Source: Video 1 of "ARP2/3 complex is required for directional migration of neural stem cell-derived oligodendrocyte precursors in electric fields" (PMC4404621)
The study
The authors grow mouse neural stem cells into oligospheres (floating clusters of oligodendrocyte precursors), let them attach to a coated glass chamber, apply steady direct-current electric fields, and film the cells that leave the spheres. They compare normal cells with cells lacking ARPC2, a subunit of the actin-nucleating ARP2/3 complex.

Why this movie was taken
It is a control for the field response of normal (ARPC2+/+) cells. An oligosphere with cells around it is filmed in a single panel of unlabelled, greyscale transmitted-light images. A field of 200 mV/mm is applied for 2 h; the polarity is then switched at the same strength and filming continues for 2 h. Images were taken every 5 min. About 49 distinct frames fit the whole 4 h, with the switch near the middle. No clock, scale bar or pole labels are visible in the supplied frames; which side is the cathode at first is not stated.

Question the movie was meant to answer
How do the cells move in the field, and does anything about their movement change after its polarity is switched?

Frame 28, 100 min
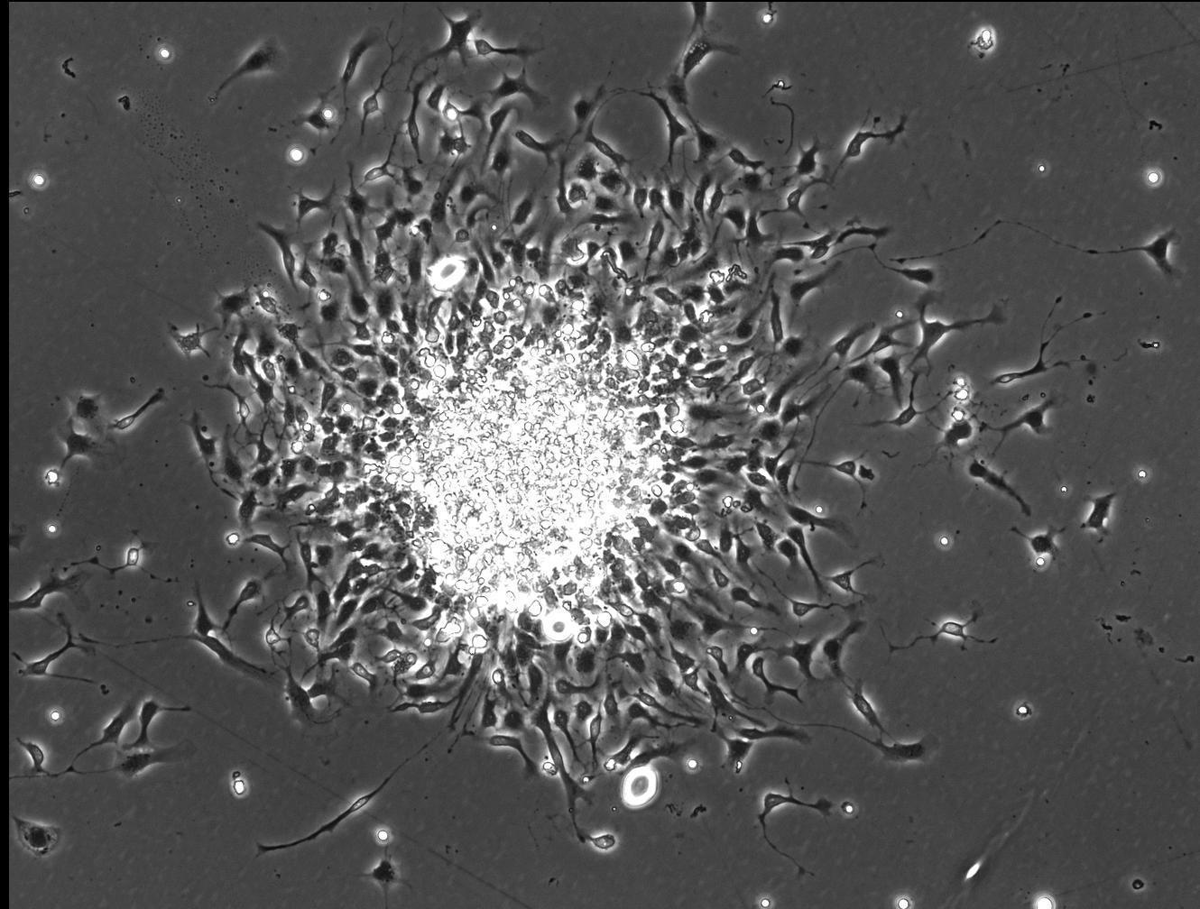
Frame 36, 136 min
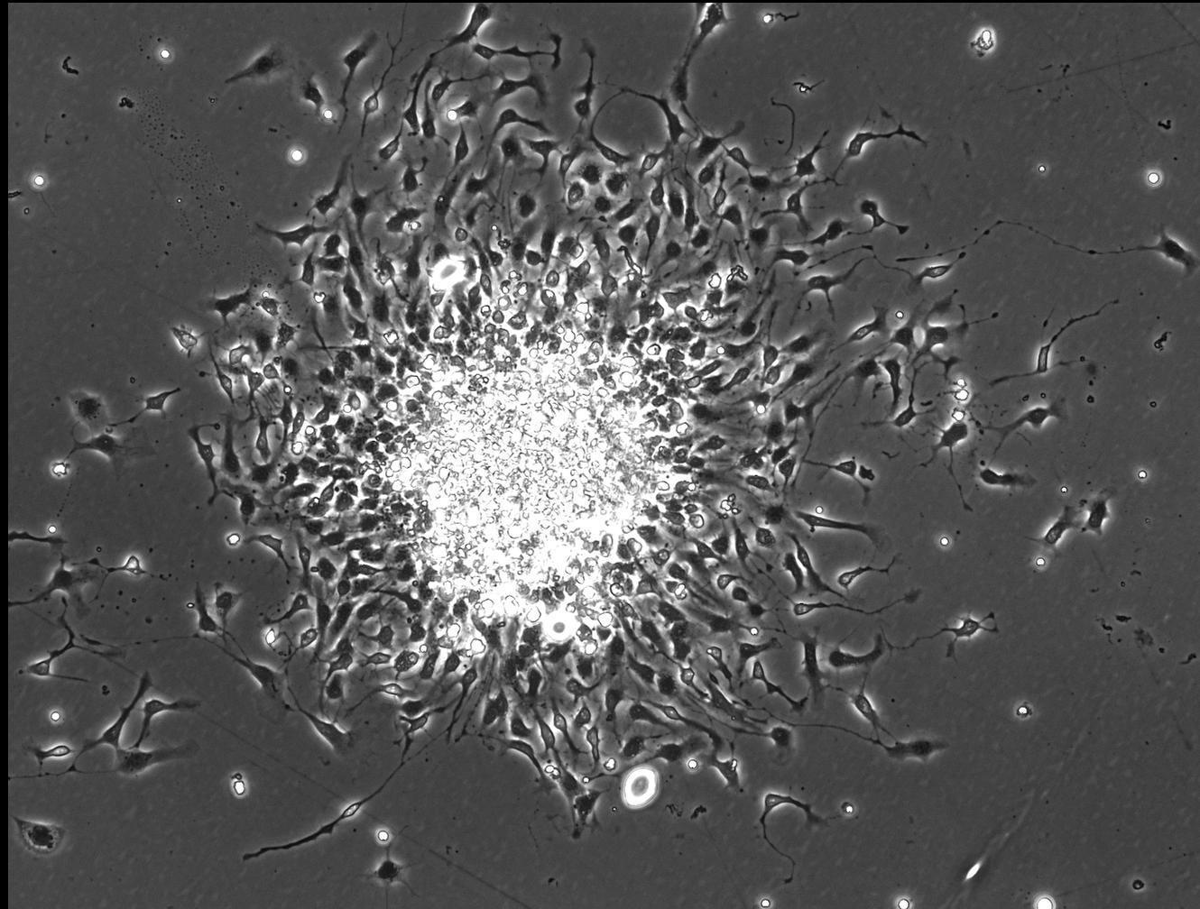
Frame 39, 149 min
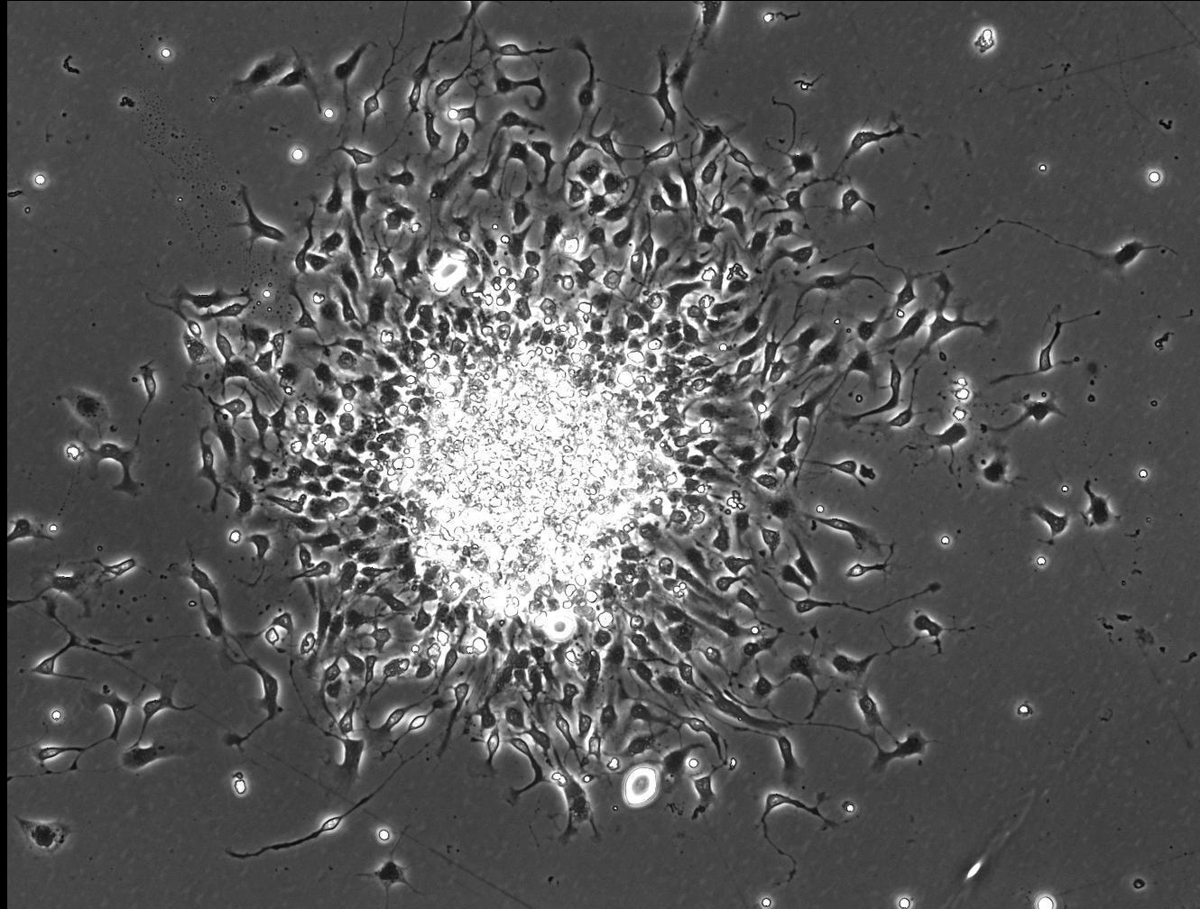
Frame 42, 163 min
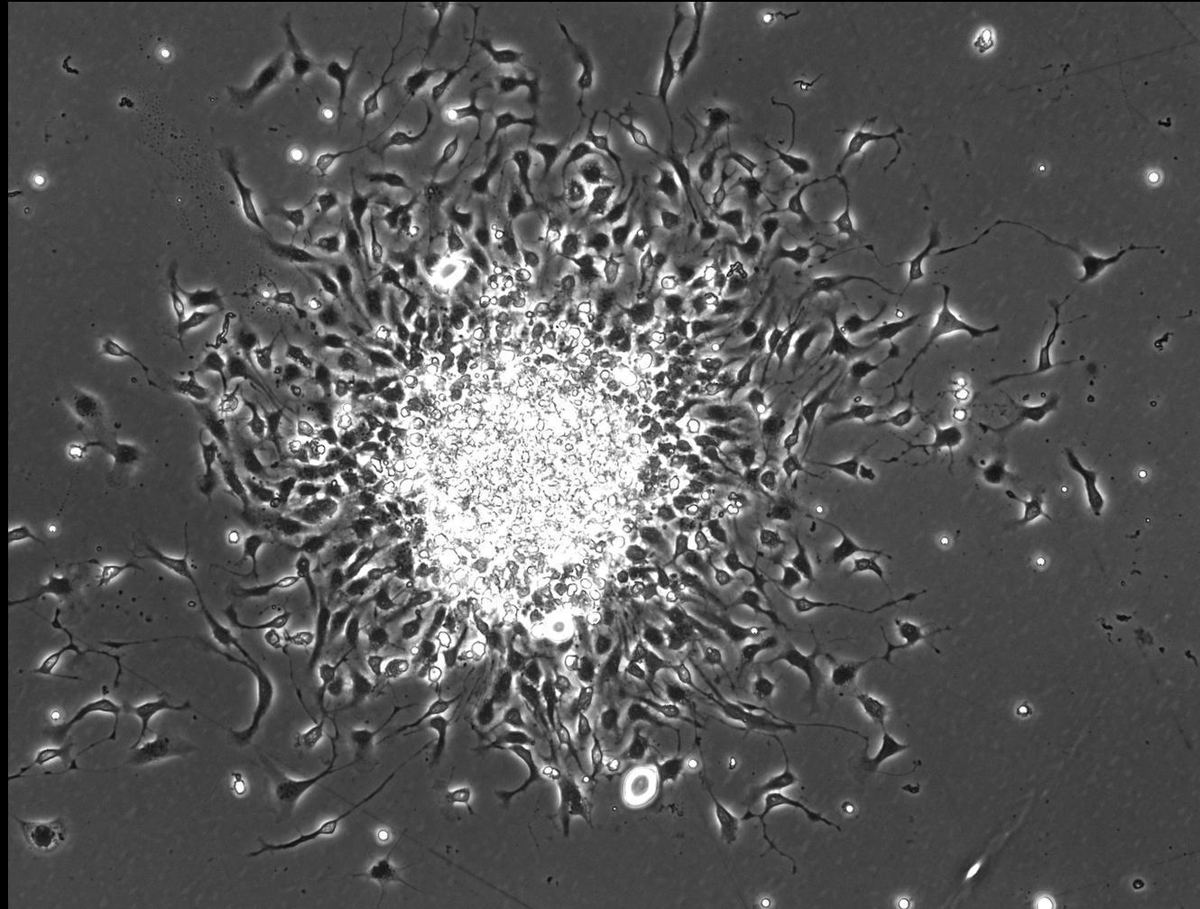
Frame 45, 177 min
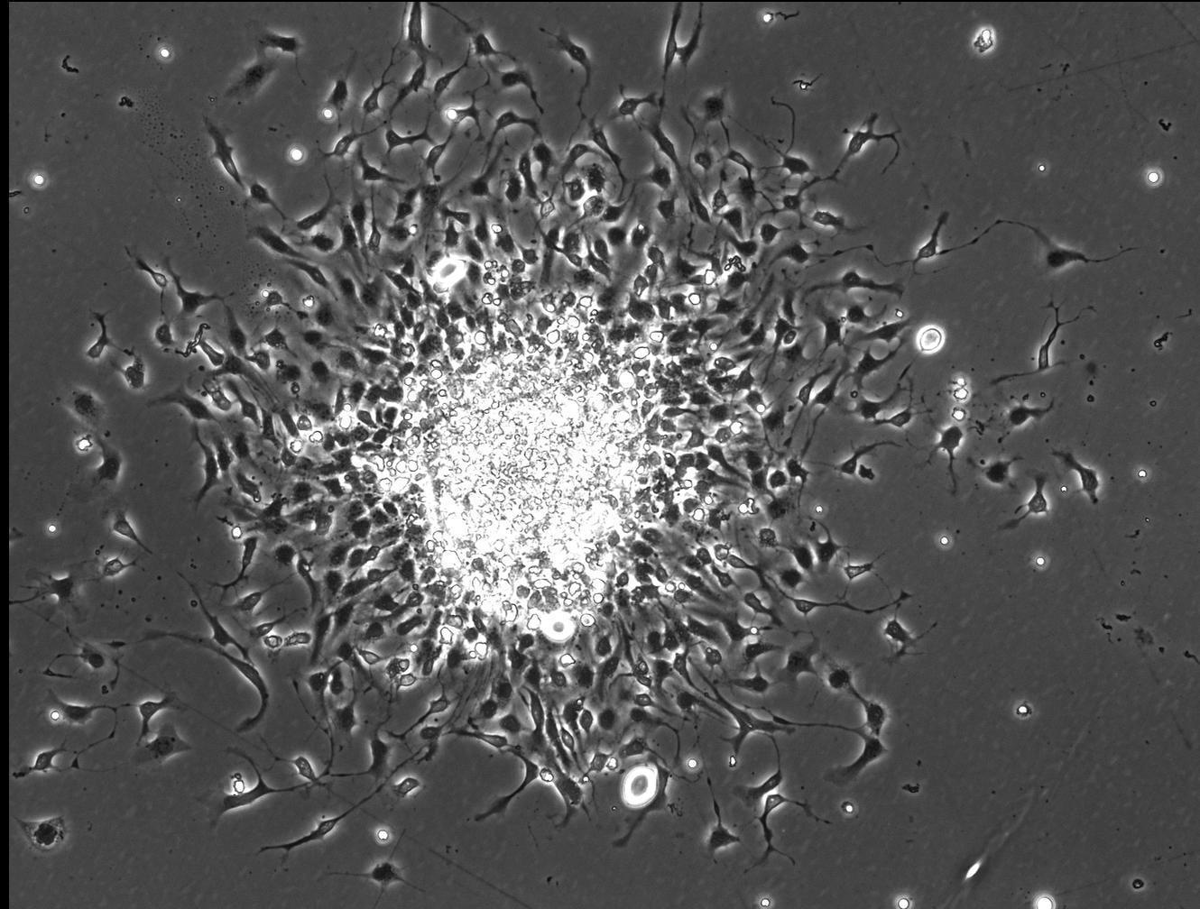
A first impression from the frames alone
Average motion changes within 5-10 min, but the flank already favoured by dispersal responds before the opposed flank. Measured in the earlier notes: average motion toward the old cathode falls by more than half in the first image after the switch and points to the new cathode afterwards. The newly favoured flank moves outward at once, while the other stalls and turns inward only after about 154 min. Inference: field sensing may be fast everywhere, with the visible delay set by dismantling an old front or by opposing contact cues. A small passive shift of the cells could contribute to the very fast part.

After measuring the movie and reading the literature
Outer cells reverse together; one inner zone doesn't
When the electric field is flipped, brain precursor cells far from their cluster reverse together on both sides within about 5 to 20 minutes, while cells close in on the side now facing the positive pole keep drifting outward, so that side looks late when all its cells are averaged.

What cannot be tested comes first. There is one sphere and one switch, and none of the four other movies contains a reversal. Mechanism, sparse cells and the opposite switch direction are untested.

The clock needs correcting. Frames 31-35 are cards, showing the cathode moving from right to left. Using the times printed in Fig. 3E, the stated 154 min is about 145 min.

The first reader saw something real. Debris is still across the switch, while cell motion weakens in the first interval and then points to the new cathode. The left flank moves outward at once; the right hovers near zero and turns inward at about 147 min.

Distance from the sphere separates two behaviours. Far from it, both flanks shift together: by soma matching each changes by -1.33 px per 5 min, difference 0.00 [-0.62,0.62], and flow agrees. On the right, steps toward the new cathode rise from 127/354 to 85/169, on the left from 109/256 to 77/128, so this is a population shift and not a reversal by every cell. Pseudo-switches give no change. Outer left cells also had to abandon the old direction, so dismantling an old front does not explain a flank difference there.

Close to the sphere the flanks do differ. Inner left, top and bottom cells change by -0.76 to -0.87, but inner right cells do not (+0.13 [-0.13,0.39]); the right-left difference is 0.89 [0.52,1.27], and soma matching agrees. They stay outward in 20 of 23 later intervals. This contradicts my initial explanation, a single drive added to constant dispersal. It also is not simply a delay, since most of this zone does not turn within 2 h. Averaging it with the outer cells makes the right flank look late.

Why the inner right holds out is unknown. Crowding that blocks only return toward the sphere is attractive, but before the switch inner outward speed was equal on both flanks (difference -0.01 [-0.22,0.21]), and only afterwards unequal (-0.61 [-0.82,-0.41]). A local peculiarity of this sphere is therefore possible. Video 4 likewise lacks stronger inner outflow on the cathode side.

The paper plots only 2 h averages and tracks peripheral cells; Fig. 2 suggests field and dispersal compete, and Fig. 5 has no reversal. The nearest work already shows neural precursors reversing within 15 min and weaker field response in cluster cores. What remains is the flank-specific inner zone at reversal, a modest, unreplicated case.

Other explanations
1. The opposed flank is truly slower to respond. For: the inner right lacks the early change; whole-right fit has a slow tail (tau 44 min, CI 20-120, against left 3 min, CI 0.5-13); with pre 85-120 min the inner right slows a little by 180-240 min (flow -0.24 [-0.43,-0.04]; soma -0.08 [-0.38,0.21]). Against: outer cells of the same flank turn with the other side; the inner right mostly never turns in 2 h, so 'later' is not shown. About 20%. A lag of some 10-15 min in outer cells is not excluded.
2. One common drive plus constant dispersal everywhere. Fits whole flanks and outer cells, rejected for the inner ring. About 5%.
3. Drift, passive push, or missing time across the cards. Debris is still, and inner right does not shift, which argues against bulk displacement; elapsed time rests on Fig. 3E. About 5%.
4. Sphere spreading or bright-core flow counted as inner cell motion. Soma matching agrees with flow, but both use the same images. About 5%.

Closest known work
Nearest: PMC3166127 (opened). Adult mouse neural precursors, 250 mV/mm: 80.0% of 45 cells reversed within 15 min, as early as 3 min, all within 30 min; cells near the core moved less along the field than edge cells, attributed to obstruction. Same: fast reversal, core-edge difference. Left as new: opposite flanks compared at a reversal, and only one inner sector failing to shift.
PMC10925272 (opened): epithelial leading and trailing edges as field cue plus or minus outward cue; no reversal, other tissue.
PMC8307614 (opened): strongly collective keratinocytes take 35 min longer to align; no flank-specific reversal in passages read.
PMC5133942 (opened): rat OPC electrotaxis; no reversal time course in passages read.
PMC5666257 (opened): neurosphere cells integrating field and grooves; no flank timing in passages read.
PMC4413998, PMC4603535, PMC8942472: search results only.

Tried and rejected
Tests needed but impossible here: opposite switch direction, more spheres, sparse cultures, actin or PI3K reporter. Common drive plus constant radial offset: an additive simulation put the inward crossing at a median 137.5-142.5 min for lags of 5-8 min (observed 147.5), but the inner ring contradicts it. One-way blocking: not supported before the switch. Radial component before/after: p=0.49 against 85-120 min, but p=0.045 against 60-120 min. Late differences are mixed: outer flow at 180-240 min right-left -0.67 [-1.03,-0.25] with pre 85-120, outer soma at 150-180 min +0.69 [-0.11,1.46] with pre 60-120. Soma matching per frame is noisy with 15% zero steps. Counts are cell steps, not independent cells; bootstrap units are intervals. Video 5 outer right +1.03+-0.29 is sparse and its inner ring unmeasurable. Movies 2-5 drift came from background flow, less secure than debris.

